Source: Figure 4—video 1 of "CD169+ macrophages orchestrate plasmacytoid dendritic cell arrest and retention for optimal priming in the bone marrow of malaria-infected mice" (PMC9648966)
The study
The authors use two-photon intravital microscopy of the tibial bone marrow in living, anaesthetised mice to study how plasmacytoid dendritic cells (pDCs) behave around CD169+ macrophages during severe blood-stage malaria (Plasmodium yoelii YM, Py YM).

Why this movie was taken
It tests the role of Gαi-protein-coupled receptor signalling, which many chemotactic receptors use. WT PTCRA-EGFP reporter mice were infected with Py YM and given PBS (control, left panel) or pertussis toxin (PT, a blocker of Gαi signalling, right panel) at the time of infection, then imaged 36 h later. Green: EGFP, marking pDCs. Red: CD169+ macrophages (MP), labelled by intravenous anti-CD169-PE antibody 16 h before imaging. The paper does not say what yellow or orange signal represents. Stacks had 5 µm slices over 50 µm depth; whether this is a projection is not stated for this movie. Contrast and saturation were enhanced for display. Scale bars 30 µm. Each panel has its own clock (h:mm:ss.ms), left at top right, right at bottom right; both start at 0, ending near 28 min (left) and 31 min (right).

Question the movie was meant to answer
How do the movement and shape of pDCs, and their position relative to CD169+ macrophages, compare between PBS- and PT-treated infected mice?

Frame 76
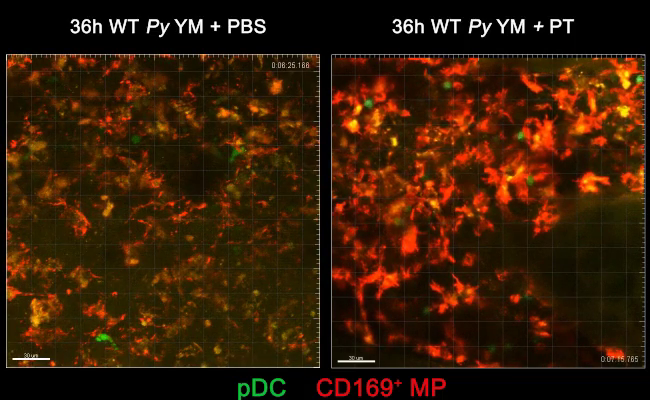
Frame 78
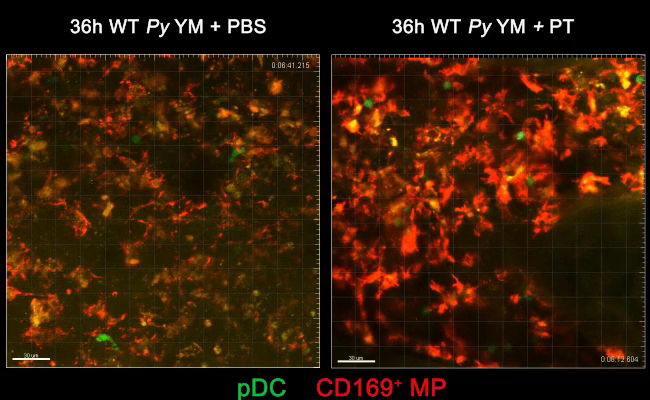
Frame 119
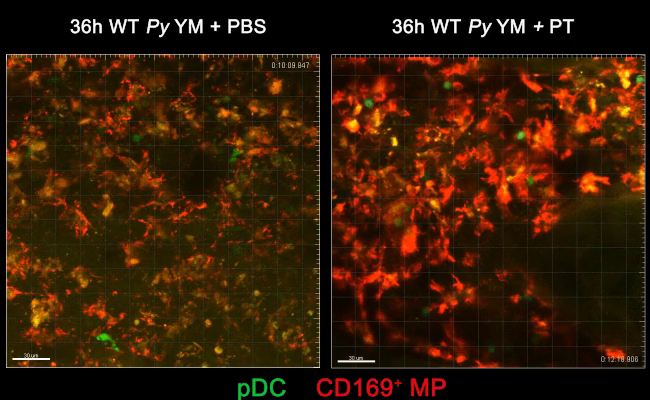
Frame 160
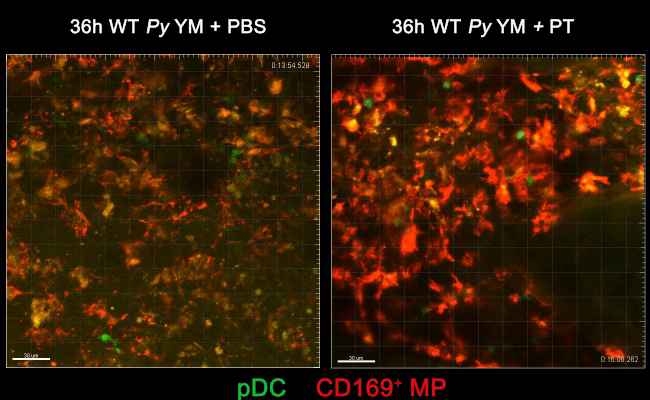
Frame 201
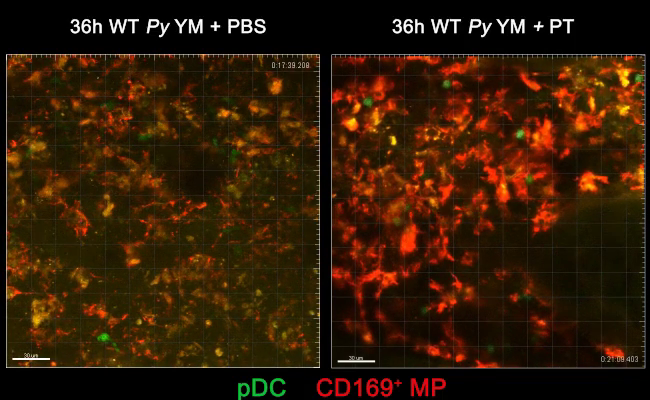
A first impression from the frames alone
One control pDC keeps a single fixed-tip process for about 20 minutes while its body contracts. Seen: the cell extends a thin process from one end, later draws its blunt end into a compact body, and keeps the tip in nearly the same place as the process thins and dims. Established: searching leukocytes usually replace their protrusions within minutes. Inference: adhesion to a macrophage or to matrix may anchor the cell at both ends, so the process could be a long-lived tether or contact site more than a probing arm. A trailing tail in a stalled cell, or a process leaving the imaged depth, could look similar.

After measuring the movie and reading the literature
One stalled immune cell holds an arm in place
In the bone marrow of a malaria-infected mouse, one stalled plasmacytoid dendritic cell grew a thin arm in a few minutes and then kept its tip near one spot for at least 14 minutes, and probably about 20, while the other end of the cell drew in by a few micrometres.

In marrow of a mouse with severe malaria, plasmacytoid dendritic cells (pDCs) stop crawling among CD169+ macrophages. Does one such cell hold a single arm by its tip? The tip does stay put for many minutes. Whether anything holds it is untested: that needs raw 3D stacks, an adhesion or actin marker and integrin blockade, none of which is available here.

The evidence is one cell. It starts compact, its blunt end beside a macrophage process. Between about 4 and 8 min a stub grows from about 10 to 16 µm. The same recording, turned upside down, serves as the WT panel of Figure 3 video 2 (correlation 0.93). That second encoding shows the tip steady from 8 to 22 min and back at the same distance at the end. It guards against the false jumps of video compression, but it is not a second cell. Regional drift was 0.8 µm in total.

Some readings go against a perfectly fixed tip. At 22-26 min both encodings place it nearer the body, and a mask tracker does the same. Faint signal remains at the old site, so dimming is my preferred reading, but brief retraction is possible. The other end draws in by about 2-5 µm. Most late dimming is shared with the body and field. The arm loses signal faster than the body at 12-16 min, but the body may be saturated, so I do not infer that cytoplasm moved.

A macrophage anchor is not supported. The strongest red signal near the tip is ordinary for the field, and its mean is low, partly because of green bleed-through. The macrophage process at the blunt end faded faster than the field, which weakens anchorage at both ends. A trailing tail is unlikely because the tip itself grew outward.

Repeats are thin. Of four control infected pDCs followed, this one is clear and one more, in Figure 2 video 2, is a candidate: its far edge stays within roughly 5 µm for 38 min, but without drift correction and possibly as two cells. A second PBS pDC changed shape and faded, and one in Figure 2 video 1 was confused by a passing cell. One PT-treated pDC followed was round.

The paper reports arrest, elongation, PT rounding and longer contacts in Figures 2-4 and text, not process dynamics. Figures 5, 6 and the figure supplements were not opened. Epidermal T cells already show dendrites that grow and then anchor. What is left is tip timing for one pDC.

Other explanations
These overlap and need not sum to one. (1) Trailing tail of a stalled cell. For: thick body with a thin beaded tail. Against: the arm formed by outward growth of the tip and the body core drifted towards it, not away. 0.15. (2) Passive lodging in a tissue gap without adhesion. For: the tip lies between red structures with no red enrichment. Against: nothing decisive. 0.35. (3) Second cell or fragment abutting. For: bright bulb at the tip; such overlap really occurs in Fig 2 video 1. Against: gradual growth and a green neck in two encodings. 0.1. (4) Focus or depth change. For: field and body dim together; projection status of this movie is not stated. It may explain the dips at 22-26 min and the late thinning (0.6), less so the fixed tip (0.15). Against: a red bar near the tip remains visible, 37 to 22. (5) Brief retraction and regrowth of the arm at 22-26 min. For: tracker and kymograph readings in both encodings. Against: faint signal at the old tip site. 0.25. (6) Codec stasis. Against: several keyframe refreshes and a second encoding. Under 0.05.

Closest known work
Nearest for the behaviour: PMC6023976 (opened): in epidermal gamma-delta T cells a new dendrite buds, changes length, then its distal end anchors over several to tens of minutes; here the cell and tissue differ and there is no molecular evidence of anchoring. Nearest for the system: PMC9648966 (source, opened) and PMC5085251 (opened): arrested, elongated pDCs with sustained macrophage contact, described at cell level. PMC2583051 (opened): Langerhans cells keep almost immobile dendrites; dermal DCs arrest and become dendritic-shaped, but with pseudopods that retract fast. PMC11254756 (opened): steady-state marrow pDCs move at about 4 µm/min. PMC3656870 (abstract only): anchored monocyte membrane tethers. Left as new: only tip timing for one arrested pDC in infected marrow.

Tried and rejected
Mask-based tip tracking jumped when the dim neck fell below threshold; the kymograph reduced this but still dips at 22-26 min. Fig 3 video 2 as a repeat: rejected, same recording. Fig 2 video 1 candidate: rejected, a second cell passes. Fig 2 video 2: lowered from repeat to candidate, since drift and cell identity are unresolved. Tip contact with CD169+ membrane: not supported. Earlier wording that the blunt end moved only 2 µm used an oblique axis and understated it; corrected from a check. The claim that arm dimming at 14-15 min cannot be bleaching was dropped because body saturation was not tested. A bridge in the +DT panel broke within a couple of minutes, only a loose contrast. Checks failed. Source text and Fig 4 were opened earlier than asked, alongside the first pixel check.

